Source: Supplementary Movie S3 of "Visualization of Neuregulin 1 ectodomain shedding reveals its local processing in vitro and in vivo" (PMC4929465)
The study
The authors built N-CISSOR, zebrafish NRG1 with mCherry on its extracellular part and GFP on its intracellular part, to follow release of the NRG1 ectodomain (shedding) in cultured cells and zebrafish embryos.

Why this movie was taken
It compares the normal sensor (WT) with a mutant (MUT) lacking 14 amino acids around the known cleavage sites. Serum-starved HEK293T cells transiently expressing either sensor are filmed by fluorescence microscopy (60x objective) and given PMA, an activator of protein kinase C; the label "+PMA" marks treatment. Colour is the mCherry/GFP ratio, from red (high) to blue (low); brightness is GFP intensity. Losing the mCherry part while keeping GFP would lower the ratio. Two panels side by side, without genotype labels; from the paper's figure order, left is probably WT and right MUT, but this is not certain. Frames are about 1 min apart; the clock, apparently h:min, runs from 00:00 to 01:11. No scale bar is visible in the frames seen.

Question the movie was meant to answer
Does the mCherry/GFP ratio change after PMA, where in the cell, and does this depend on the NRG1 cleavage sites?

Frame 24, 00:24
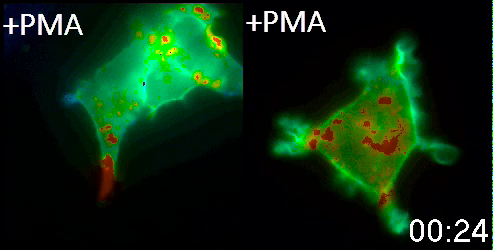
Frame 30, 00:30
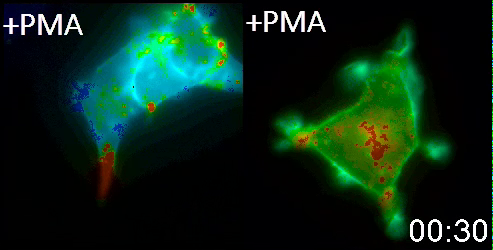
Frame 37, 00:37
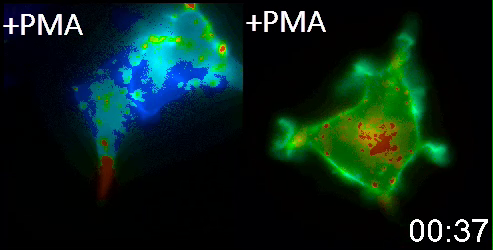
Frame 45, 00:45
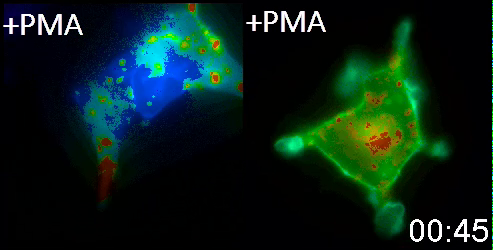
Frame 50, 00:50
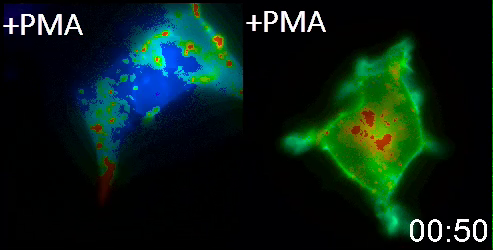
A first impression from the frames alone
Many WT high-ratio bodies dip in ratio with the surface, then return larger and higher while much of the surrounding cell remains low. Seen: around 00:27-00:43 many bodies in the WT cells lose their highest ratio and fewer are visible. From about 00:47 they reappear, and by 01:02-01:11 they form a column in the lower-left cell and a thick chain in the neighbour. Bodies in the mutant stay high throughout. Inference: GFP stubs left by cleavage may enter endosomes and temporarily lower their ratio, then lose GFP signal through acid or degradation. Other routes are re-uptake of released mCherry ectodomain, delivery of uncut sensor to lysosomes, or an optical effect in which low-ratio membrane above and below first masks the bodies and later loses GFP. A two-phase history is more informative than simple persistence of a protected pool.

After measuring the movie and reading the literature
Spots fade with the surface, then partly return
After a drug makes cells shed a surface protein, their red-glowing internal spots seem to fade and come back; the fading largely follows the changing glow of the surrounding cell, while what brings them back differs between cells and is not settled.

PMA makes these cells shed the mCherry-bearing outer part of an NRG1 sensor. The first reader saw vesicle-like bodies in the WT cells lose and regain a high mCherry/GFP ratio. I asked whether the bodies changed or only their surroundings.

Direct tests of cause are missing: there are no raw channels, optical sections, pH blockers or medium changes for this movie. One test went against my own first reading. A model with constant mCherry in each body fitted no better than a constant offset above the surround, and much worse in the chain.

The observation stands. The high-ratio area dips and partly returns in 3 of 3 WT regions: 290, 92, 216 pixels; 150, 1, 86; and 396, 56, 267. It also appears when bodies are chosen by mCherry. The mutant cell does not dip. An independent PMA-treated cell in Movie S1 dips without returning, so the full history repeats in 0 of 1.

The dip is best explained by the surround. In widefield images, light from membrane above and below each body enters its pixels. The body ratio fell no more than the local ring in 3 of 4 regions, and by 0.015 more in the fourth. GFP in the bodies did not clearly rise during the dip, which speaks against cleaved stubs entering them.

The return has no single cause. In the lower-left cell body mCherry is flat while surrounding GFP falls by 29%, so the body stands out again. In the neighbour's chain GFP falls at the bodies themselves, 0.724 to 0.533, faster than mCherry; acid loss or thinning of a bright border would both fit. In the upper cell mCherry excess rises, 0.071 to 0.167, as in the S1 cell, 0.069 to 0.112. That S1 cell still shows no return, and its GFP did not fall. Recapture of shed protein, more uptake, or merging bodies could raise the excess; none was tested, and the mutant also drifts up slightly.

The source paper already identifies such bodies: mCherry-only dots whose GFP reappears with bafilomycin, in Rab7-positive vacuoles, also present in the mutant. It does not follow them in time, and Fig 3e stops at 30 minutes. What is new is small: a time course in one movie of known acidic bodies, whose dip is largely optical and whose return is unexplained in part.

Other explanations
1. GFP stubs enter bodies, then their GFP is lost. Entry: GFP excess of bodies does not rise during the dip. Lower-left 0.048 (frames 15-20) to -0.046 (41-45); chain 0.208 to 0.113-0.146; upper reaches 0.071 at 41-45 but is 0.109-0.105 against 0.169 earlier when bodies are picked by mCherry. About 8% as cause of the dip. Late GFP loss at bodies: supported in 1 of 3 regions, the chain, where GFP excess falls 0.15 to 0.03 and body GFP falls 0.724 to 0.533 against mCherry 0.413 to 0.363. Acid loss in the bodies or thinning of the overlying bright cell border would both fit. About 20% for the return in that cell.
2. Added mCherry in bodies (re-uptake of ectodomain, or more uncut sensor). For: excess rises in upper WT cell and S1 PMA cell, 2 of 4 regions; S1 DMSO and GM6001+PMA are flat overall. Against: flat in lower-left after frame 15, falling in chain, and MUT+PMA also drifts up 0.045 to 0.058. Highest-ratio selection may favour merged bodies. About 25% as a contributor.
3. Clustering of bodies. For: the column and the chain look merged; largest chain body regrows to 253 px. Likely for 'larger', about 60%; merging was not tracked.
4. Display alone (hue steps, clipping). It exaggerates the change; mCherry-selected bodies still dip and return in mean ratio. About 3% as sole cause.

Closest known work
Nearest is the source, PMC4929465 (opened): same bodies, identified as acidic late-endosomal sites with quenched GFP. Left as new: the time course after PMA, a dip and partial return in 3 regions of one movie.
PMC6562731 (passages opened): double-tagged BACE1 reports vesicle pH with bafilomycin/chloroquine; same principle, no shedding.
PMC4237969 (passages opened): APP reaches lysosomes and its paGFP tail is lost on gamma-cleavage; different protein and label.
PMC3931630 (abstract only): fluorescent-tag pitfalls in lysosomes. PMC3046143 (abstract only): PMA/PKC shedding of HB-EGF.
No result listed in six searches describes this history; the search covers titles and abstracts only.

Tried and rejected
Constant-mCherry model as general explanation: withdrawn. First right-hand ROI cut off the chain; replaced. Its excess itself dipped (0.115 to 0.039, then 0.106), which the linear trend in my first draft hid. Single-body tracking: 24 tracks of at least 18 frames, several on junctions or edges; illustration only. Tophat mixes bodies with edges: lower-left 55 to 38, chain 102 to 67, upper 57 to 86. Red-area fraction depends on clipping. Checks gave no output; a check's S1 lines were cut off and replaced by a check.

